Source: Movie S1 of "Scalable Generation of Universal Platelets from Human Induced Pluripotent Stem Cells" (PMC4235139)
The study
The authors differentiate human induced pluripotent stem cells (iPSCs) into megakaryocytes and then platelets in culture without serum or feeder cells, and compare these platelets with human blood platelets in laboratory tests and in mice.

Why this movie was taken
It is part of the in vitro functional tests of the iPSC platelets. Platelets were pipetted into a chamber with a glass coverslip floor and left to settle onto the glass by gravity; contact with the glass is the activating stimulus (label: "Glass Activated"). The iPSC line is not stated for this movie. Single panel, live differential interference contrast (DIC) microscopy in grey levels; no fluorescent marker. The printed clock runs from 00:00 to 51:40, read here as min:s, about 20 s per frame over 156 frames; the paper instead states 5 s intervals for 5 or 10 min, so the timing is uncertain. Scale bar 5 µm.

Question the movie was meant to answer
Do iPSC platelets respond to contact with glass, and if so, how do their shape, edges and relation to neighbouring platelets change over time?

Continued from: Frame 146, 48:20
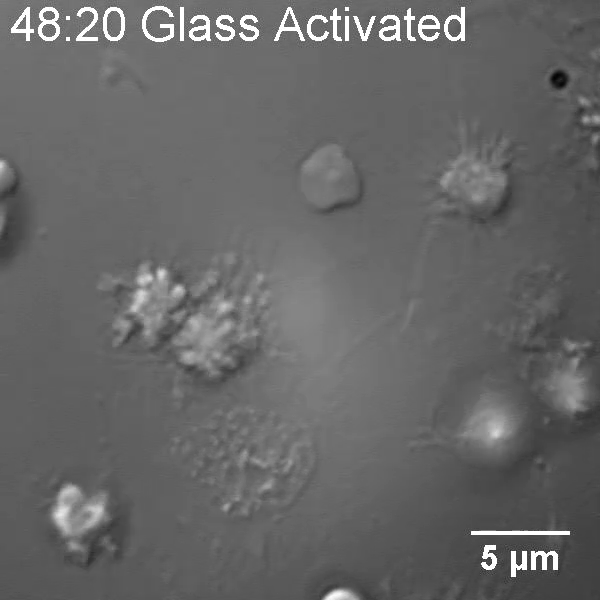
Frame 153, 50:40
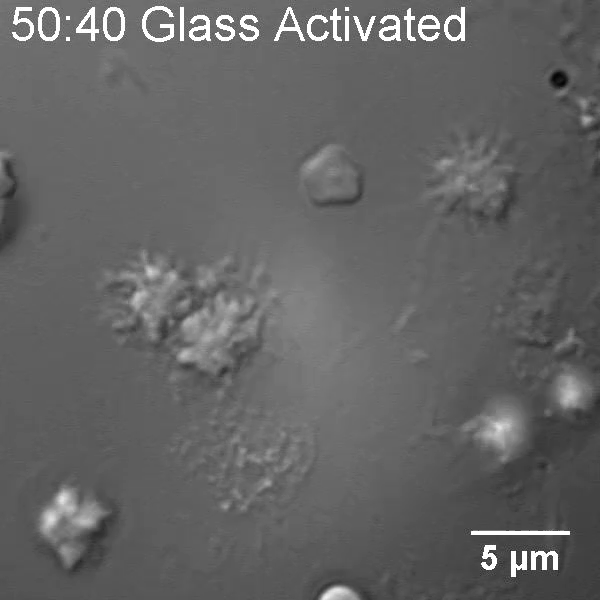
The attached platelets are still cycling between protrusion and retraction, with no new stable lamella. The third pushed out a side lobe at 48:40, lost relief from about 49:20 and opened from a compact core into a low star about 4.5 µm across, with filopodia around most of its edge. It has reversed from similar states before, so this is not yet spreading. The angular newcomer's cleft grew shallow by 49:20, then deepened as it pushed up short points by 50:20, so cortical contraction there also alternates with protrusion.

The edge platelet's curved line faded by 49:20, and two short separate folds stood there by 50:40, again better explained by a ruffling margin than a tether. The body beyond it has rounded up and pulled clear of a small ridge; that ridge may belong to the edge platelet, which weakens my attachment argument. The ragged newcomer stays put, its surface rougher. The first platelet's granular centre keeps its smooth rim, with no sign of its former broad margin.

One paired platelet fans out a lower, spikier fringe while the other keeps a thick folded core, their spacing unchanged. The fourth went from notched to five-sided, still unspread.

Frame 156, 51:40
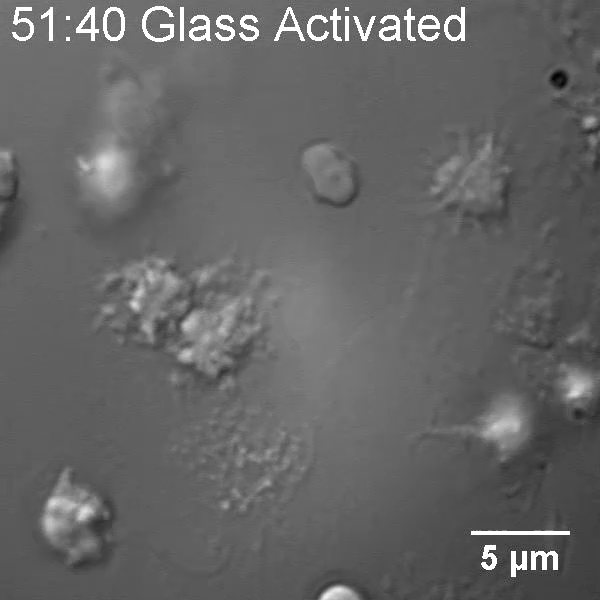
The platelets end the movie still remodelling individually. The paired platelet that had fanned out spikes has lost most of them by 51:20, leaving short folds and a central hollow, so that fringe was another reversible protrusion; the pair's spacing is unchanged. The third platelet stays low and open, with fewer, coarser filopodia and a smoother surface between them, perhaps membrane beginning to web the spikes, though it has reversed before. The ragged newcomer's thin process stands out from 51:00, about 3 µm long and steady in direction, strengthening the case for filopodial anchorage.

The edge platelet's two folds vanished by 51:00, one fold rose at 51:20 and then faded, again fitting burst-like ruffling. The angular newcomer filled its cleft and raised a point, while the fourth became a narrower oval. A new blurred body moved about 4 µm toward the pair, unattached.

Overall, platelets that settle on glass mostly grow filopodia, and the two earliest spread, but unevenly: the edge platelet's margin lasted, ruffling in bursts, while the first platelet's broad margin was lost from view and left a rimmed granular centre. Glass as the trigger is likely but has no comparison here, and aggregation is not shown.

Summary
Platelets landing on glass can engage surface receptors, remodel actin, extend filopodia and then flatten into lamellae, using reserve membrane. DIC shows the shapes but not these signals. Two iPSC platelets were already knobbly at 00:00 and both had filopodia by 00:40. By 13:20 the first had spread to about 12 µm around a low granular centre; its outer margin faded from about 29:00, and by 42:40 a smooth rim about 7 µm across bounded the granules. The edge platelet's centre flattened more slowly, but its margin stood nearly continuous from 21:20 and later ruffled in bursts. A third arrived by 01:20, probably passed over the edge platelet, settled by 03:20 and grew filopodia from about 09:00, then alternated between a compact core and a low star. A fourth landed between 07:40 and 09:00 and stayed smooth, changing outline beside one thin filament. Two more drifted in together at 17:40, about 4 µm apart, then grew spikes and widened at that spacing. Of the later arrivals, some drifted away, while others apparently anchored, including the angular newcomer by 47:00 and one with a steady process by 51:00. Responses were strongly uneven. All times follow the printed clock, which may overstate real durations.

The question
Partly. iPSC platelets change shape on glass: compact bodies at 00:00 become low granular centres with thin outlying margins or ridges by 13:20-21:20, and later arrivals carry radial filopodia (24:00, 42:40, 47:00). Edges progress from spikes to probable thin lamellae in only the two earliest platelets, and the first platelet's broad margin does not last; the others repeatedly protrude and retract, or stay smooth. The two spread platelets' edges meet at about 32:00, and the pair, probably already linked on arrival, stays side by side, but its centres do not draw together, so aggregation is not shown. Glass as the cause is plausible rather than proven, because several platelets were rough before visibly settling and no non-activating surface is shown.

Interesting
1. The fourth platelet changes outline for over 40 clock minutes without spreading, while one thin filament keeps its direction from about 13:00 to 33:00. One-point anchorage may let it rock or remodel without enough adhesion to spread; it may also lack receptors or signalling competence, or not be a typical platelet. The filament and shape changes are clear, the cause is not. Calcium imaging, CD41/CD42b labelling and added thrombin would help, with interference reflection microscopy to show its contact.

2. The third platelet cycles between core and star without a lasting lamella, and the first loses its broad margin after spreading. Actomyosin contraction may outpace adhesion, although the first platelet's lamella may only have thinned beyond detection. In blood platelets on fibrinogen, the passage from filopodia to lamellipodia can also be partial (PMC7281675), and filopodial and lamellipodial spreading occur in the same preparation (PMC4776100). I am confident of the cycling, less of the margin's fate and much less of the mechanism. LifeAct imaging, low-dose blebbistatin and fibrinogen-coated glass would test it.

3. Some newcomers pass over or beside spread platelets without being held (14:40, 18:20, 35:20-36:00, 45:00). Too little active αIIbβ3 or bridging fibrinogen could explain this, but so could bodies floating above the surface. One crossing, at 42:20, coincided with a flare of ruffling, though similar flares came without one. I am moderately sure of the non-capture and unsure of the cause. PAC-1 labelling, added fibrinogen, an αIIbβ3 blocker and z-stacks could separate these.

